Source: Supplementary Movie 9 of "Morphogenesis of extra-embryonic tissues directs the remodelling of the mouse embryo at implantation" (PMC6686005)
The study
The authors film mouse embryos cultured outside the mother to learn how the blastocyst changes into the elongated post-implantation egg cylinder, and how the epiblast and the extra-embryonic tissues take part.

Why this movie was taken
It follows the last step of this change in two untreated embryos recovered at E4.75, one per panel, left and right. Both carry Pdgfra-GFP and E-cadherin-GFP. Pdgfra-GFP is generally used as a nuclear marker of primitive endoderm and its derivatives (visceral and parietal endoderm); E-cadherin-GFP marks cell-cell contacts. Both are GFP and appear in the same yellow, so only position in the cell (bright nuclei versus outlines) separates them. Live imaging on a Leica SP8 multiphoton microscope; whether frames are single planes or projections is not stated. One frame every 5 min, 97 frames, about 8 h; no clock is printed. Each panel has its own scale bar (length not stated for the movie; 20 µm in the paper's figures).

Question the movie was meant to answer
How, if at all, do the extra-embryonic ectoderm and the visceral endoderm change in shape and position over this period?

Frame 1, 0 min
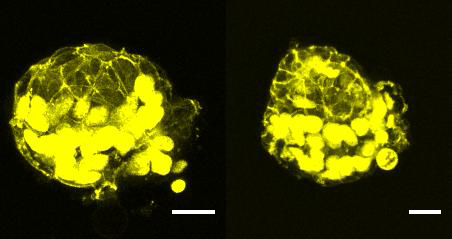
Each embryo is a late blastocyst at implantation, built from three lineages. The epiblast will form the body, the polar trophectoderm above it gives rise to the extra-embryonic ectoderm, and the primitive endoderm becomes visceral endoderm around the epiblast and parietal endoderm migrating along the mural trophectoderm. From other work, the egg cylinder forms as the polar trophectoderm thickens and folds inward, pushing the epiblast toward the blastocyst cavity. The movie asks whether the extra-embryonic ectoderm and visceral endoderm change shape and position together at the end of this process.

At the start, both embryos are rounded rather than elongated, with two territories. One is a dome of cells outlined by E-cadherin and largely lacking bright nuclei, probably polar trophectoderm or early extra-embryonic ectoderm. Its cells look broad and stretched in the left embryo, smaller and more tightly packed in the right. The other carries crowded Pdgfra-positive nuclei, probably mostly visceral endoderm; they reach up the flanks of the dome, so the border is uneven. Nuclei straggling off one side of the left embryo may be parietal endoderm, and the isolated round bodies are probably shed cells. The epiblast cannot be identified, and saturation hides contacts among the endoderm cells.

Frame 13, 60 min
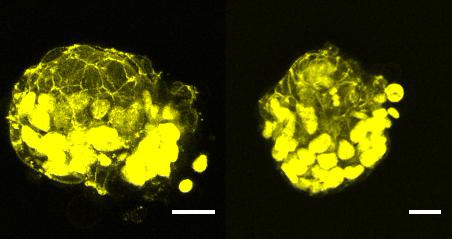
The visceral endoderm is probably beginning to settle around the inner tissue, more clearly in the right embryo. Its Pdgfra-positive nuclei go from a crowded band to a cup lining the flanks and tip, with a few still scattered across the middle, and dim, E-cadherin-outlined tissue shows between the arms of the cup. That tissue could be extra-embryonic ectoderm or epiblast; nothing here separates them. An attached round cell travels about two scale-bar lengths up one flank, while the opposite flank's nuclei rise only slightly and the tip and dome apex stay nearly level. Turning of the whole embryo in the image plane would lower the opposite flank, so the cell is probably carried by local movement of the tissue beneath it. A tilt or deeper view may still contribute, since the dome's cell outlines blur. A bright body inside the dome breaks into small pieces, probably a dying cell.

The left embryo changes less. Its dome cells keep their contacts, so the epithelium stays intact, while the column of endoderm nuclei on one flank thins and dims as the cluster below packs together, either by moving down or by leaving focus. Neither embryo has clearly elongated.

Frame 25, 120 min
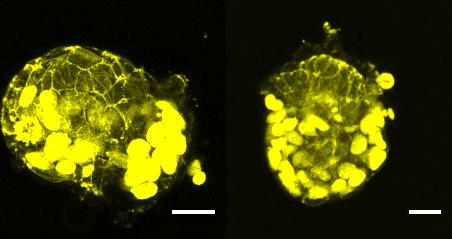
The visceral endoderm is proliferating while it wraps the inner tissue. In the right embryo, nuclei near the tip go from smooth to mottled, one forms a compact bar, and about 100 min two small bright bars lie apart in one dark cell, as in anaphase. The Pdgfra reporter therefore seems to mark chromatin, and mottling probably reports its condensation; a left-embryo nucleus looks mottled at 120 min. Divisions would supply cells to cover a growing egg cylinder.

The right embryo's endoderm cup now has straighter flanks, with E-cadherin-outlined tissue and a bright midline contact inside it, possibly epiblast. The nuclei that crossed the middle fade mainly between 100 and 110 min, too abruptly for migration alone, so a deeper view probably contributes. The dome's small cells look clearer and broader, but the embryo has barely lengthened.

In the left embryo, endoderm nuclei separate into two flank groups, with E-cadherin-outlined dome cells visible between them. Descent of extra-embryonic ectoderm or rolling could explain this.

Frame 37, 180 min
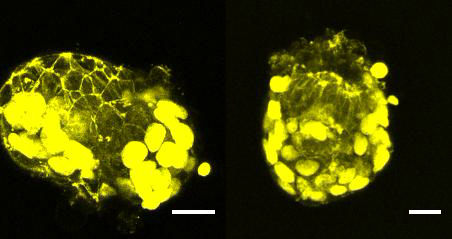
The extra-embryonic ectoderm and visceral endoderm are probably interlocking in the right embryo. Between about 130 and 160 min its small, rounded dome cells give way to a palisade of tall cells, with E-cadherin along their sides and concentrated at their upper ends. That rim sinks toward the tip as the uppermost Pdgfra-positive flank nuclei move up almost level with it. The endoderm therefore sheathes more of the dome. Bodies on both flanks climb, the clearest endoderm nucleus by just over half a scale bar, while the tip stays fixed; turning in the image plane could not raise both flanks. Apical constriction could narrow the palisade cells and fold the trophectoderm inward, but constriction is not measured here. A ragged cap spreads above them, perhaps collapsing mural trophectoderm, and the midline contact fades, so a deeper view may contribute.

In the left embryo, the mottled endoderm nucleus compacts, and at 130 min two compact bodies lie side by side in its place, as in anaphase. Only one ragged mass shows from 135 min, so division is likely but unconfirmed. The dome keeps an intact epithelium whose upper cells now look smaller. Faint large-cell outlines become visible beside the far endoderm group, whose nuclei loosen into a spaced layer, suggesting rearrangement.

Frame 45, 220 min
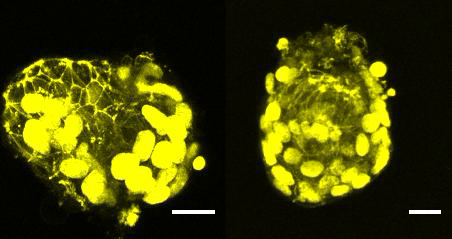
The visceral endoderm is probably spreading into a more continuous sheath. In the left embryo, its crowded near-flank mass loosens into separate Pdgfra-positive nuclei, and two now lie in the gap toward the opposite group, so the layer nearly spans the distal side. One of these peels away from the near-flank mass between 185 and 195 min, shifting about a nuclear length and then staying put. That is fast for crawling, so rolling or a focus change probably helped. On the far flank, the upper nuclei lengthen and line the embryo's edge, as expected if cells flatten while spreading, though tilting could look similar. The dome's E-cadherin mesh stays intact.

In the right embryo, the uppermost nucleus of one flank keeps climbing, by about a third of a scale bar, and another endoderm nucleus appears beside it at about 205–215 min, level with the upper part of the palisade. A small body on the opposite flank rises too, while the tip stays fixed, so the sheath is probably still extending upward. The palisade cells now look bowed, and their E-cadherin-rich rim has become patchier but has barely sunk further. Infolding has therefore slowed or moved out of view while the endoderm continues to advance, with no clear elongation.

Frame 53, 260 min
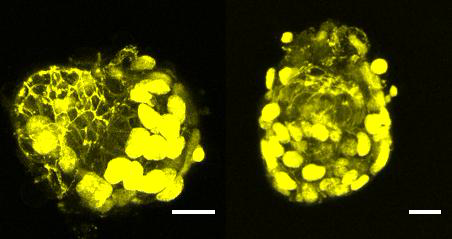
The trophectoderm-derived dome of the left embryo is probably compacting. Its E-cadherin mesh pulls in from the outer edge and top while the far-flank endoderm nuclei barely move, so this is not simple drift of the whole embryo. The outlines inside become smaller and denser, mainly after 245 min, with contacts still connected. Apical constriction, which helps fold polar trophectoderm inward in other work, would produce this, but rolling could bring different, smaller cells into view.

Rolling or a focus shift very likely contributes, because the near-flank Pdgfra-positive nuclei fade together, turning grainy as E-cadherin contacts emerge among them; chromatin condensation would not be so synchronous. One of the two nuclei bridging the distal gap fades by about 235 min, which weakens my earlier claim of a nearly continuous layer. The far-flank nuclei form a more orderly crescent.

In the right embryo, the endoderm sheath, palisade rim and tip hold their places, so infolding is paused or very slow.

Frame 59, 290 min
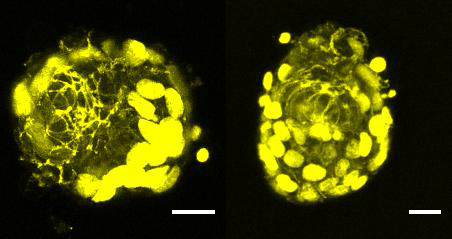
The left embryo's trophectoderm-derived dome is probably folding inward as endoderm encloses it. Its small central cells crowd together until, by 290 min, their E-cadherin contacts form a dense knot, with larger cells stretched around it and some contacts converging on it. That pattern fits apical constriction, though I cannot tell apical from basal surfaces here. The dome's outer margin retracts, fastest after 275 min, while a broad, blurred signal spreads around it and resolves into elongated bodies at the embryo's edge. These are probably Pdgfra-positive endoderm cells, and the notch beside the dome disappears, giving a rounder embryo.

The opposite endoderm group barely moves, which argues against simple whole-embryo rotation, but the suddenness suggests that tilting or a focus change contributes. The near-flank nuclei I described as fading may therefore have shifted to this margin.

In the right embryo, the palisade, sheath and tip hold position while an upper-flank endoderm cell probably divides. A nucleus overlapping a stable neighbour turns ragged by 265–270 min, compacts at 275 min, and from 280 min is replaced by two small bodies, one above and one below that neighbour along the embryo's edge. Daughters placed this way would lengthen the sheath.

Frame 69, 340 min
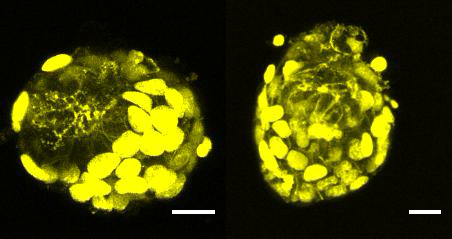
The left embryo's trophectoderm-derived tissue probably now lies inside an endoderm covering, as expected if the dome has folded inward to form extra-embryonic ectoderm. Its E-cadherin mesh withdraws from the margin mainly between 300 and 315 min and gathers into a branched central core. Darker tissue surrounds this core, and faint cell outlines fan from it toward the endoderm, consistent with tall cells whose E-cadherin-rich apices meet centrally. By 340 min the core looks more granular and less connected, so junctions may be remodelling or the view deepening.

The blurred marginal bodies resolve into flattened, widely spaced Pdgfra-positive nuclei, supporting their endoderm identity; whether they are visceral or parietal is unclear. They sharpen nearly in place, so focus contributes and their migration is unproven. The opposite endoderm cluster loosens into a broader layer.

In the right embryo, the palisade and sheath persist and the tip keeps its width. On one side near the tip, an endoderm nucleus that is smooth at 330 min turns ragged by 335–340 min, probably condensing its chromatin for division, so the local change in outline there is more likely a cell rounding up than growth or tapering of the tip.

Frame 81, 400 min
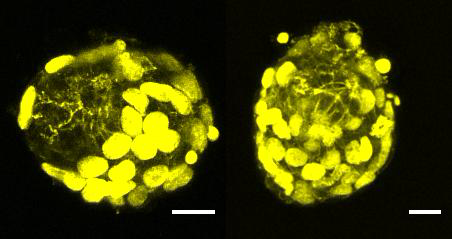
The left embryo's probable extra-embryonic ectoderm seems to be organising into an epithelium around a shared apical seam. Its coarse, granular E-cadherin core thins by about 370 min into a branched line that then keeps its shape. This weakens my suggestion that the core was losing its connections. From about 380 min, short, nearly parallel contacts appear between this seam and the endoderm cluster, as expected from the lateral sides of tall, packed cells. A slow change of depth could also reveal them, and the dim nuclei brightening in place along the lower margin show that the view is shifting.

The flattened endoderm nuclei stay around the core, so the enclosure persists, while the opposite cluster spaces out slightly. The embryo has not clearly lengthened.

In the right embryo, the palisade and endoderm sheath hold while the layer adds cells. The ragged nucleus near the tip opens into a ring with a dark centre at 345 min and two unequal bright bodies by 355 min, as expected from a dividing cell, though one body is soon lost among its neighbours. Several flank nuclei change together after 390 min, suggesting tilt, and the tip looks rounder by 400 min. Another flank nucleus looks ragged from about 390 min, possibly condensing chromatin for division.

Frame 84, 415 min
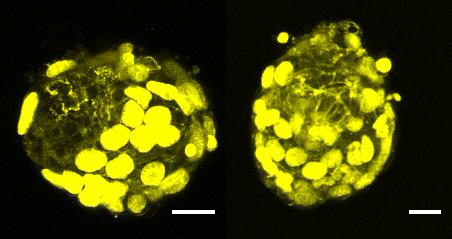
In the right embryo, the endoderm sheath is adding cells. The flank nucleus that looked ragged at 400 min draws into a more compact body by 405 min, splits into two small, bright Pdgfra-positive bodies by 410 min, and by 415 min is replaced by a longer mass along the embryo's edge. This sequence fits chromatin condensation, anaphase and the start of re-formation of daughter nuclei, and so supports the earlier suspicion of division; a fragmenting dying cell is less likely. If both daughters stay in the layer, they would extend coverage. The palisade and tip otherwise hold position.

In the left embryo, the E-cadherin seam of the probable extra-embryonic ectoderm shortens at its lower end and curves into a partial loop around darker tissue. Junctions may be remodelling around a shared apical surface, perhaps ahead of a cavity, but no lumen is demonstrated and a change of depth could produce the same loop. The main endoderm cluster keeps its arrangement, so the enclosure is stable.

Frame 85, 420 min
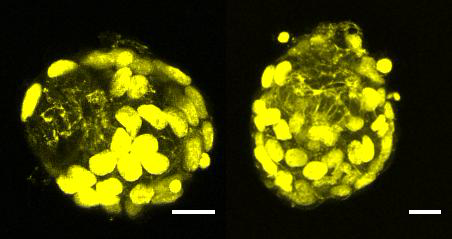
The left embryo's endoderm layer stays together while the embryo rolls, so this abrupt change probably isn't cell migration. Within five minutes, the main group of Pdgfra-positive nuclei moves about one nuclear length toward the lower margin. Neighbours keep nearly the same spacing and order, and attached round bodies travel with them. The embryo's outline moves much less, and flattened nuclei at the far margin shift slightly the opposite way, as expected if the near surface turns beneath the imaging view. Nuclei blurred at the upper margin come into clearer view, showing endoderm cells there too.

The E-cadherin core of the probable extra-embryonic ectoderm and the parallel contacts beside it shift in the same direction by nearly the same distance. Core and endoderm therefore turn as one body, with no sign of the layers sliding past each other. The seam looks more broken and granular, but a curved part of it still arches around darker tissue, so the partial loop is not simply lost with the new angle. Whether it borders a cavity remains unproven.

In the right embryo, the palisade's tall contacts, endoderm sheath and tip hold position, so its architecture is stable.

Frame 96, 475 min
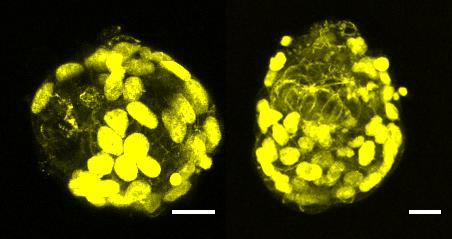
In the right embryo, the endoderm is still adding cells as it ensheathes the probable extra-embryonic ectoderm. A flank Pdgfra-positive nucleus turns speckled by 430 min, becomes compact and irregular by 440 min, and separates into two parallel bars by 450 min: condensation, then anaphase. Small daughter bodies follow. An upper-flank nucleus becomes ragged at 455–465 min, perhaps another division. By 475 min, bright fragments beside the palisade could be dividing or dying cells.

The palisade persists, its tall, bowed contacts becoming clearer and broader, mostly after 465 min. Cells may be widening as the epithelium matures, but the suddenness and shifting flank nuclei suggest a changed view. The embryo lengthens little, if at all.

In the left embryo, endoderm nuclei space out: a touching row of three breaks by 450 min, its outer member joining neighbours nearer the margin. This unequal movement suggests local spreading or stretching, though rolling over a curved surface could contribute. The E-cadherin core shrinks into compact patches, leaving a lumen unproven.

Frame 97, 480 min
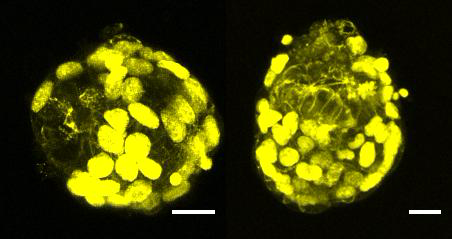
The right embryo's endoderm is probably still proliferating as the movie ends. The bright fragments beside the palisade draw together within five minutes into one compact, spiky-edged Pdgfra-positive body, as expected if condensed chromosomes are gathering before anaphase. Division now looks likelier than the cell death I also considered, although no separation is seen. The palisade keeps its tall, bowed E-cadherin contacts between the endoderm flanks, so its clearer, broader appearance isn't a single-frame flicker.

The left embryo's endoderm nuclei shift only slightly and keep their order, and the E-cadherin core stays in patches, so its layer is stable over this interval.

Over eight hours, the right embryo best supports coordinated change: the probable extra-embryonic ectoderm sank inward as tall cells while endoderm climbed both flanks against a fixed tip, with divisions supplying cells. This favours real upward spreading, although active crawling is unproven. The right outline ends longer than wide, but much of the added length is the ragged cap; the left embryo ends rounder than it began. Neither shows a demonstrated lumen.

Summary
The visceral endoderm is an epithelium that wraps the inner tissues, while polar trophectoderm becomes extra-embryonic ectoderm. In the right embryo, the Pdgfra-positive endoderm goes from a crowded band to a cup by 60 min. By 180 min, the dome's small cells have given way to a palisade of tall cells, probably extra-embryonic ectoderm, with E-cadherin concentrated at one end and endoderm nuclei high on both flanks. This arrangement then persists. Endoderm cells divide at about 100, 405–415 and 440–450 min, probably also at 275–285 and 335–355 min, and perhaps from 480 min, and could supply covering cells.

In the left embryo, the dome's E-cadherin mesh draws into a knot by 290 min, then a dim central core flanked by flattened endoderm nuclei. Rolling or focal shifts contribute, most clearly in this embryo.

The right embryo's outline, about as long as wide at 60 min, ends roughly a quarter longer than wide. Most of this arises by 180 min and includes the ragged cap; the distance from palisade rim to tip changes little afterwards, while the body widens by about a fifth between 105 and 480 min. The left outline instead becomes rounder, from about 1.4 times longer than wide to nearly circular.

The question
The movie answers partly. In the right embryo, the probable extra-embryonic ectoderm becomes a bowed palisade set inward between endoderm flanks (0 versus 180 min, most change at 130–160 min). The uppermost flank nucleus on one side climbs steadily from about 80 to 220 min, by just over one scale bar, and then levels off. Bodies attached to the other flank rise too, while nuclei near the tip stay put, so turning in the image plane cannot explain it. The palisade rim stops sinking at about 180 min, so the endoderm's advance overlaps the infolding and continues briefly after it. The left embryo agrees more loosely, with its dome replaced by an endoderm-bordered core (180, 290 and 415 min). Together they suggest that the ectoderm folds inward as endoderm extends over it. Single-GFP imaging, unknown depth and rolling leave active crawling unproven. Neither movement is shown to drive the other.

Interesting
First, the right palisade's E-cadherin-rich rim suggests apical constriction, which other work reports in polar trophectoderm (PMC8826647). A later study of intact embryos found no folding and proposed that trophoblast cells instead invert their polarity (PMC10157138). Confidence is moderate for polarised tall cells, low for constriction. Staining for Cdx2, ZO-1, Par6 and phospho-myosin, then tracking apical areas in 3D with and without ROCK inhibition, would separate shrinking outer apices from apices newly formed in the core.

Second, endoderm cells divide while the layer encloses the inner tissue, and daughters at 280–285 and 405–415 min end up along the embryo's edge. In-plane division could extend the sheath without thickening it. I am fairly sure of division, unsure of orientation. Spindle imaging and lineage tracing could measure orientation, and brief mitotic blockade would show whether spreading needs new cells.

Third, the left embryo's endoderm nuclei are flattened and spaced around the E-cadherin core but rounder and crowded elsewhere (415 min). They may reflect stretched visceral endoderm or parietal endoderm; confidence is low because viewing angle matters. Volumetric imaging with visceral and parietal markers, plus laser cuts to measure tension, would distinguish these.

